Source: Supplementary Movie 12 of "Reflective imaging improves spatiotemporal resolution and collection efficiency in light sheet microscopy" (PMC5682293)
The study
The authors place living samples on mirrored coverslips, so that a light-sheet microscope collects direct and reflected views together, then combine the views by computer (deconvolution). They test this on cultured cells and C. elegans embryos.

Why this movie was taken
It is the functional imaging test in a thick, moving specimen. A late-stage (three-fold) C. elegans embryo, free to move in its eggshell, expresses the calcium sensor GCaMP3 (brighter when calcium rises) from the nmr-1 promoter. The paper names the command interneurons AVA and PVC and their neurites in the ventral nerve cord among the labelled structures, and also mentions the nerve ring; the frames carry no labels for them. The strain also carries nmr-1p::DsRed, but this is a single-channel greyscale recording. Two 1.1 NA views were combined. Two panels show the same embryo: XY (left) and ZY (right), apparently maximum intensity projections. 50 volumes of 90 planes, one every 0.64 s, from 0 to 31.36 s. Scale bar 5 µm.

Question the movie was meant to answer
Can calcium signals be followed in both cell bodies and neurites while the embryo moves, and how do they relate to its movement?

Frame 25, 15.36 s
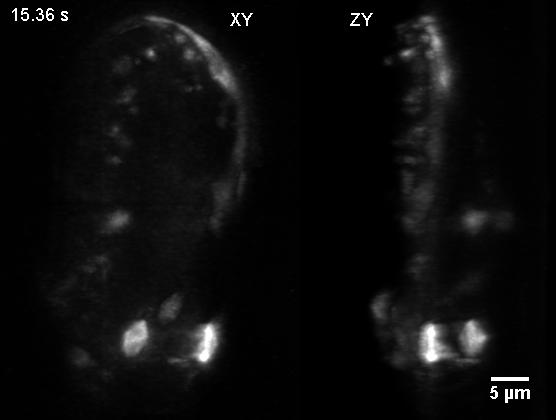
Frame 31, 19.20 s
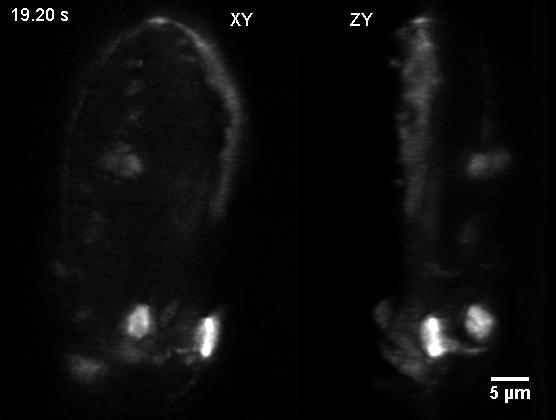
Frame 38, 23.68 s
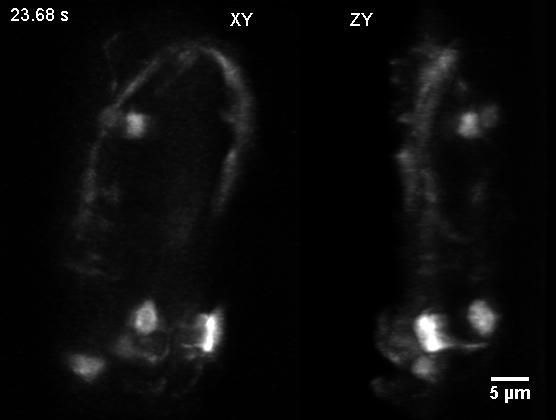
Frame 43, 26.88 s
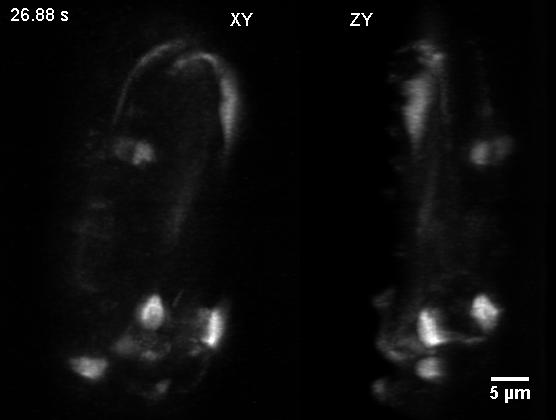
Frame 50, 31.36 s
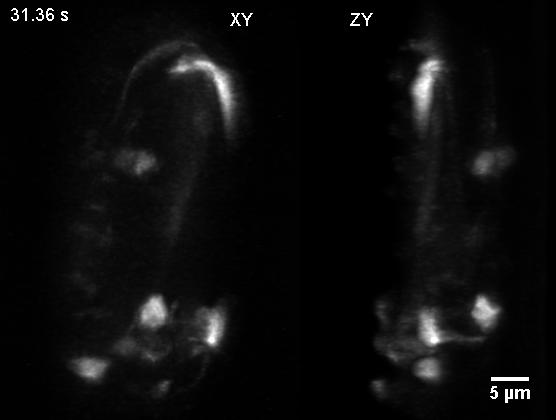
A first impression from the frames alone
A neurite bundle about doubles its GCaMP3 signal while the embryo is nearly still and labelled cell bodies do not change. Frames: from about 28 s to the end the arched bundle brightens over several volumes in both views. It slides less than about 1 µm, and its width hardly changes. The two head neurons, the two dim cells between the folds and the far-fold cell stay nearly constant. Known: calcium can rise locally in neurites, and GCaMP3 reports calcium. Inference: this is the cleanest calcium candidate in the movie because blur and travel are smallest here. The slow ramp without any matching soma change suggests compartmental neurite calcium, synaptic input onto the cord processes, or activity in a neuron whose soma is not visible. It occurs in quiescence, so it does not simply follow ongoing movement; it could precede the next bout.

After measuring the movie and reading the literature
Nerve bundle brightens while visible cell bodies stay steady
In the last two to three seconds of a film of one living worm embryo, a single folded bundle that looks like nerve fibres nearly doubles its calcium-sensor glow while four separate cell groups in view stay steady, but the test that would separate calcium from a change of shape cannot be made from this film.

The decisive test cannot be run: this film has one channel and projections only, so the red-channel ratio and a true three-dimensional sum are out of reach. What follows is one event in one bundle of one embryo.

The brightening is there. The arched bundle sits on a plateau at frames 45-46 and steps up over frames 47-49 (29.4-30.7 s), falling slightly at frame 50. Arc sum and volume proxy rise x1.93 from frame 45; a plainer XY sum gives x1.59 from frame 46. The gain is at the apex and upper limb; the lower tail does not rise. Four of four separate cell regions and the background stay steady, so lamp and display are excluded. A neighbouring arc dims.

Is it calcium? Against: this flat bundle can roll, and at frames 29-30 its peak fell by a third with little travel. A simulation showed that tilt alone can change my volume proxy up to twofold, and the XY sum more. The first step is no larger than some earlier ones (1-4 of 21). From frame 48 the bundle moves 1.1-1.4 µm and narrows in ZY. For: tilt leaves the peak unchanged in that simulation, whereas peak, sum and proxy rise together here. Over three frames the proxy and sum exceed all 19 earlier changes; the peak exceeds 18 of 19. Gains outweigh losses twelvefold, and to frame 48 shifts are under half a micrometre. I put local calcium at about 55% and geometry at about 30%.

The claim that cell bodies do not change holds only for separate visible ones: a cell-like swelling rode on this limb at frames 38-41 and may lie inside the wedge. Quiescence is only partly right, as the fold shifts during the rise. Compartmental signalling, synaptic input, cell identity and any coming bout are untested, and the film stops.

The source paper already reports that the cord brightens more than the AVA body during the opening backward bout. Its full-length cord trace has a bump near 23-27 s and is then flat, AVA is flat, and PVC does not double. Either the trace misses this bundle or it contradicts the rise. What is left as new is small: one late, local, unreplicated event of a known kind. No other movie uses this sensor strain, so it cannot be repeated here.

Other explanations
1. Geometry: rolling, compaction, overlap or refocusing of a flat bundle (about 30%). For: frame 29-30 roll (peak x0.64, thresholded sum x0.65); simulated tilt alone can give the proxy change; ZY narrows at frame 49; peak change matched in 1 of 19 earlier 3-frame steps. Against: tilt alone does not raise the peak; peak, sum and proxy rise together; little compensating loss; rise starts before narrowing.
2. A soma inside the wedge is active (a version of the calcium reading; perhaps 30% given calcium). For: swelling at frames 38-41. Against: the thin apex arm rises as much or more.
3. More cord slides into the window (about 5%). Travel of 1.1-1.4 µm on a bundle over 10 µm long gives roughly 10-15%.
4. Local light-sheet or mirror effects (about 5%). Needs raw views; neighbours do not brighten.
5. Non-neuronal expression such as gut (about 3%). Continuous with the cord-like bundle; not excluded.
6. Lamp, display gain or bleaching (under 2%). Flat background and cells.

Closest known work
Nearest, opened: PMC5682293, the source. Same embryo and sensor; cord transient larger than the AVA soma signal during backward movement. Left as new: one later event, at one fold, outside the marked backward period, not described there and not evident in its plotted trace.
PMC9448323 (opened, passages): late embryos, RIS cell-body calcium tied to quiescence, with a red-channel motion control of the kind missing here. Another neuron, soma only.
PMC5780044 (opened, passages): premotor axons AVA/PVC in the cord; motor neuron oscillation without premotor input. Passages read do not show embryonic neurite calcium.
PMC4764590 (opened, passages): embryo untwisting; no GCaMP work in passages found.
PMC6325537 (abstract only): RIA encodes head orientation. Its compartmental calcium is established knowledge, not read here.
The embryo AVA paper cited as reference 16 (likely Ardiel 2017) was not found in the open collection.

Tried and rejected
Global gain, lamp or display change: rejected. Peak brightness alone: not enough, since a roll changes it x0.64 and 1 of 19 earlier 3-frame changes matches the end. Volume proxy as a true sum: rejected, simulated tilt biases it up to x2.1. XY and ZY as independent evidence: rejected, row peaks nearly identical. The first step (frame 46 to 47) as significant alone: rejected, within the null in 1-4 of 21 steps. Naming AVA, PVC or AVG: abandoned, the cord could not be traced without doubt through frames 10-17. Movies 3 and 4 as controls: unsuitable, muscle sensor.

